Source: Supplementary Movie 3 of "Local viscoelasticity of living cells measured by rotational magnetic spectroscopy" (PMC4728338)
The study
The author lets cultured cells take up micron-size magnetic wires, applies a rotating magnetic field at different frequencies, and tracks the wires under the microscope to probe the mechanical properties of the cell interior.

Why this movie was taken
It is one of three movies of a 2.8 µm long wire inside a NIH/3T3 mouse fibroblast, filmed at different field frequencies. Here the field is 14 mT and its angular frequency is 3.78 rad/s, about one field turn every 1.7 s. The wires are made of iron oxide nanoparticles held together by polymer. Imaging is transmitted-light (bright field) with a ×100 objective, in grey levels; there is no fluorescent marker. Single panel, a small crop around the wire, which is the dark rod. The clock printed at lower right runs from 0 to 125 s. There is no scale bar in the frames shown; the wire length (2.8 µm) gives the scale.

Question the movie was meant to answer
How do the orientation and position of the wire change over time inside the cell when the field turns at this frequency?

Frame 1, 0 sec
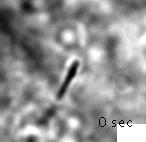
The cytoplasm of a NIH/3T3 fibroblast surrounds a 2.8 µm magnetic wire that the cell has taken up. This interior is a crowded fluid threaded by actin, microtubules and intermediate filaments and packed with organelles, and motor proteins constantly stir it. Over short times such a network stores strain like a spring. Over longer times crosslinks let go, filaments rearrange and the material flows.

The rotating field pulls the wire toward its own direction, while the surrounding cytoplasm resists. If the cytoplasm yields fast enough, the wire should follow each 1.7 s turn. If viscous drag is too great, the wire should lag, spring partly back as elastic strain is released, and oscillate with a slow net drift. The size of that recoil reports local elasticity, and the onset of slipping reports viscosity.

At the start, the wire lies nearly in the focal plane, since it is sharp along most of its length. Rounded refractile bodies up to about 1 µm across, probably vesicles or lipid droplets, sit within a micron or so of it, so it probes a crowded region. No membrane around the wire can be resolved, so it could be free in the cytosol or enclosed in an endosome. One frame cannot show whether it is already turning.

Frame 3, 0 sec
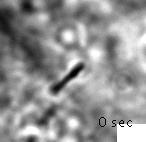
The cytoplasm gives way to the wire within a second: the wire turns clockwise by about 20° while the clock still reads 0, and each tip sweeps roughly 0.5 µm. The wire's centre stays put to within about 0.1 µm, as expected if a magnetic torque twists it without pulling it along; motor-driven transport would more likely carry it sideways.

The strain appears to stay local. The rounded bodies about a micron beyond the upper tip hold their positions, so the wire is not dragging a large rigid block of cytoplasm with it. Near the wire, the cytoskeletal mesh is probably bending while cytosol is pushed through and around it, but neither is resolved here.

The wire keeps nearly its full apparent length, so it turns mostly in the focal plane. One step cannot separate a forward turn with the field from elastic recoil, or show whether this strain is stored or lost to flow.

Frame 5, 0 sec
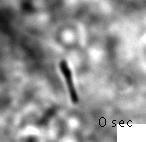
The cytoplasm lets the wire swing much further this time, probably in the opposite direction. The thicker part stays near the upper end while the wire turns counterclockwise by about 65°, and each tip sweeps roughly 1.5 µm within the same second. This reversal undoes the earlier 20° and carries the wire well past it, so it may be elastic recoil, with cytoskeletal strain built up before the movie began driving the wire back as it slips behind the field. The field could also have pulled it there. If the thick region is not a reliable mark, a 115° clockwise turn would look the same and would fit steady following.

The centre moves only about 0.25 µm, so this is still mainly rotation. The neighbouring rounded bodies barely shift even after this large turn, which strengthens the reading that deformation stays local. Successive turns should show whether the mesh springs back repeatedly or flows with the field.

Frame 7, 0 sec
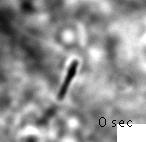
The cytoplasm now lets the wire turn clockwise again, by about 40°, after the counterclockwise swing, and this brings it back within a few degrees of its starting orientation. The thick segment stays about a third of the way from the upper end in both frames. It is therefore probably a real mark on the wire, which makes the alternative of a 115° clockwise turn in the last step less likely.

A clockwise, counterclockwise, clockwise sequence fits a wire that the field winds forward until it slips, that swings back, and that is then caught again. If the backward swing is recoil of a strained cytoskeletal mesh, the local network stores part of the work. A field that has passed the wire also pulls it backward, however, so one cycle does not prove storage. The field's direction is not visible, so which strokes are driven remains inferred.

The centre moves back by about 0.2 µm, undoing most of its last shift, and the rounded bodies nearby hold still, so there is still no sign of transport. Slow net drift, the signature of viscous flow, cannot yet be judged.

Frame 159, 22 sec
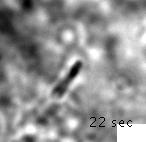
The cytoplasm is still keeping the wire out of step with the field after about 13 field turns. In each cycle of about 0.9 s, roughly half a field turn, the wire winds clockwise for more than half the time and then flips back within about 0.1-0.2 s. A full swing covers about 60-75°. This slow-fast asymmetry supports clockwise driving, with slipping once the wire lags too far. The companion movie at a much slower field agrees: there the wire turns clockwise in step with the field.

The swings first slid about 15° counterclockwise over the first 5 s, then drifted clockwise, and they are now centred about 35° clockwise of their start. The thick segment stays with the leading end throughout, so no half-turn is hidden. The clockwise drift implies that some strain is lost to flow as the network rearranges. The early backward slide shows that something else, perhaps cell-driven motion or release of earlier strain, also turns the wire.

The wire's centre has moved only about 0.2 µm and the rounded bodies beyond its upper tip remain in place, so transport is minimal. Its lower end has looked broader and paler through every swing since about 10 s, probably because it has tilted out of focus, although adhering material is possible.

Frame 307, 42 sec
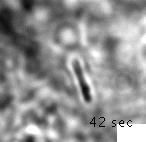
The cytoplasm around the wire has flowed as well as strained: the back-and-forth swings have been carried clockwise by about 130-140° since 22 s. The thick segment can be followed round from the upper end, over to the side and down to the lower end without a missed turn. Each swing still winds about 60° clockwise, then flips about 45-55° back. Such drift fits crosslinks letting go and filaments rearranging, so strain is not fully recovered.

Much of the change came in a burst between about 26 and 30 s. The swing centre turned about 60° and the wire moved sideways by roughly 0.7 µm, while the rounded body beyond it shifted by less than 0.1 µm. The whole surroundings change texture abruptly at 28 s, a focus change, but the wire was already turning and moving before it. A local release of the network, motor-driven stirring or flow could explain the burst; none is visible directly.

The wire now lies nearly 1 µm from its 22 s position, so transport is no longer minimal. Its centre moves only about 0.1 µm within one swing, so the swings themselves did not carry it. The pale end became sharp across the focus change, which favours tilt over adhering material.

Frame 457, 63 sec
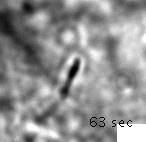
The cytoplasm goes on straining with each swing and yielding between them. The wire winds clockwise about 60°, then flips a similar angle back. Each cycle takes about 0.9 s, close to half a field turn. This fits a wire magnetised by the field itself, with equivalent ends, caught anew each half-turn; closely related iron oxide wires are superparamagnetic (PMC13733821).

The thick segment has been carried up through the other side to the upper end again, about 170° further clockwise since 42 s. The wire has therefore drifted through almost one full turn since the start, against more than 35 turns of the field. The cycles also run slightly slower while the wire drifts fast, as expected if drift and field turn in the same sense. This makes clockwise driving firmer and implies continuing flow.

The wire's centre has returned about 0.7 µm sideways, slowly over some 15 s rather than in a burst, to within 0.25 µm of where it began, while the rounded body beyond the upper tip stays put. Active cell traffic or relaxing cytoplasm could have brought it back. A bright elongated body now lies below the lower tip where two separate bright bodies lay before. The focus also changed at about 51 s, so merging or reorganisation cannot be claimed, and its identity is unknown.

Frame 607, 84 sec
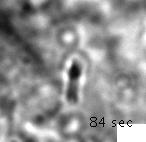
The cytoplasm still responds in the same mixed way after about 12 more field turns: the wire winds clockwise, then flips back about 60° within 0.3 s. The swing is as large as at 63 s, so repeated twisting has not visibly softened or stiffened the local network over this interval.

The drift has stopped. The swing centre has stayed within about 10° since 63 s, with the thick segment at the upper end throughout, after turning about 170° in the 20 s before. The field torque has kept cycling in the same way, so a steady viscous creep alone does not explain the pause. The network around the wire probably yields in episodes, or cell-driven rearrangement contributed to the earlier drift.

The lower end has been broad and pale at every orientation since about 66 s, as at 22 s, so the wire has probably tilted again. The wire's centre has shifted only about 0.2 µm, while the rounded body beyond the upper tip holds position. The bright elongated body below the lower tip looks a little more curved, so slow cytoplasmic rearrangement may continue, although a focus change could contribute.

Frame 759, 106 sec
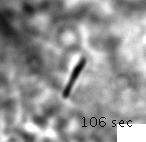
The cytoplasm keeps the wire trapped in the same slip cycle after about 13 more field turns. The wire winds clockwise by about 30° between sampled frames, flips back about 50-55°, then starts forward again. The full swing, about 60°, is as large as at 63 and 84 s, so this sample gives no sign that the local network has been lastingly softened or stiffened.

Slow flow has resumed after the pause: the swing centre has drifted about 35° further clockwise since 84 s, mostly between about 88 and 97 s. The thick segment stays with the leading end, so no half-turn is hidden. The network therefore yields again, but about five times more slowly than around 42-63 s.

The wire's centre has moved less than 0.2 µm and the rounded body beyond the upper tip stays in place, so transport is small. Both wire ends are now sharp. They sharpened within about half a second at 89 s, just as the rounded body blurred and the bright elongated body below became two spots. A focus change explains all three, so neither loss of tilt nor splitting of that body is shown.

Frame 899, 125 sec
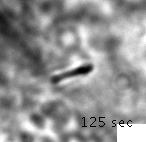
The cytoplasm is still yielding while it resists each stroke: after about 11 more field turns, the slip cycle has moved further round. The wire winds about 35-40° clockwise, then flips about 40-45° back. Even after this flip, it lies about 45° clockwise of its 106 s orientation, which was also shortly after a flip.

This drift did not build up evenly. From about 107 to 112 s the swing shrank to about 40-45° and then recovered to 60° or more. The local network may have held the wire more stiffly for a few seconds, though a passing obstacle or tilt could do the same. The swing centre stayed nearly fixed until about 118 s, then turned roughly 40-50° clockwise within 3 s, with a brief sideways shift of about 0.2 µm. The thick segment can be followed through this, so no turn is hidden. Such a step fits a viscoelastic network that holds for many strokes and then releases, probably as filaments and crosslinks rearrange, rather than a permanently elastic cage.

The wire's centre ends about 0.3 µm from its 106 s position, and the rounded bodies nearby hold still through the swing, so deformation remains local. The two bright spots below the wire look nearly joined again, as focus alone could make them.

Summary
The fibroblast's cytoplasm behaves like a viscoelastic fluid: its crowded network resists the wire on each stroke and gives way, unevenly, over many strokes. From 0 s the wire winds clockwise and then flips back within about 0.1-0.2 s, with a full swing of about 60-75°. The cycle lasts about 0.9 s, within some 5% of half a field turn once the wire's own drift is allowed for. This fits the wire lagging, slipping and being caught again twice per turn, with either end. The flip probably combines elastic recoil of the network with pull from the field that has overtaken the wire.

The swings drift clockwise through about one and a fifth turns in 125 s, while the field makes more than 70. The drift slides back about 15° in the first 5 s, then carries the thick segment down by 42 s and up again by 63 s. It pauses until about 88 s, then resumes slowly and steps forward 40-50° at 118-121 s. The wire moves nearly 1 µm sideways, mostly at 26-30 s, and mostly returns by 63 s. Swings are about 60° at 63, 84 and 106 s, slightly below the roughly 70° of the first 50 s, with a brief dip to about 40-45° at 107-112 s. Repeated twisting causes no clear lasting softening or stiffening.

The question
The movie answers it well for the wire's motion. Orientation oscillates instead of following each field turn, and the thick segment rules out hidden half-turns. The mean orientation drifts clockwise by about 430-440° in bursts and pauses. Position changes little within a swing and, apart from the excursion at about 26-55 s, stays within roughly 0.7 µm of the start. The field is not drawn, but three things indicate that it turns clockwise: the slow winding strokes, the slight slowing of the cycle during fast drift, and the clockwise synchronous rotation in the companion movie at 0.146 rad/s. Elasticity is supported by comparison. A wire at 1.18 rad/s in the other companion swings by about 70-80°, whereas a purely viscous fluid should shrink the swing about threefold between the two frequencies. With that movie's critical frequency of 0.15 rad/s, such a fluid would allow only 2-3° here. This assumes that the sites are comparable. One frequency cannot give viscosity and elasticity: in related work viscosity comes from the critical frequency and elasticity from the high-frequency swing (PMC13733821).

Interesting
First, the sideways excursion starts at 26 s and reverses by about 60 s while neighbouring rounded bodies shift by about 0.1 µm or less. Motors acting on a wire-containing endosome, or local flow, could cause it; the movement is certain, the cause is not. Label endosomal membranes, and compare field-off movies with and without nocodazole or ATP depletion.

Second, drift is uneven. The steps at 26-30 s and 118-121 s are real turns of the wire. A focus change falls within the first, but the turn began before it, and none of similar size accompanies the second. Crosslinks might release in bursts, or cell activity might push the wire. Test whether blocking myosin II or disrupting actin removes the steps and pauses.

Third, rounded bodies about a micron from the wire show no measurable motion in time with its swings (about 0.01 µm or less), so strain probably decays within that distance. I am confident about these bodies, less about the mesh, which is unresolved. Image labelled actin, vimentin and mitochondria during rotation and map displacement against distance from the wire.

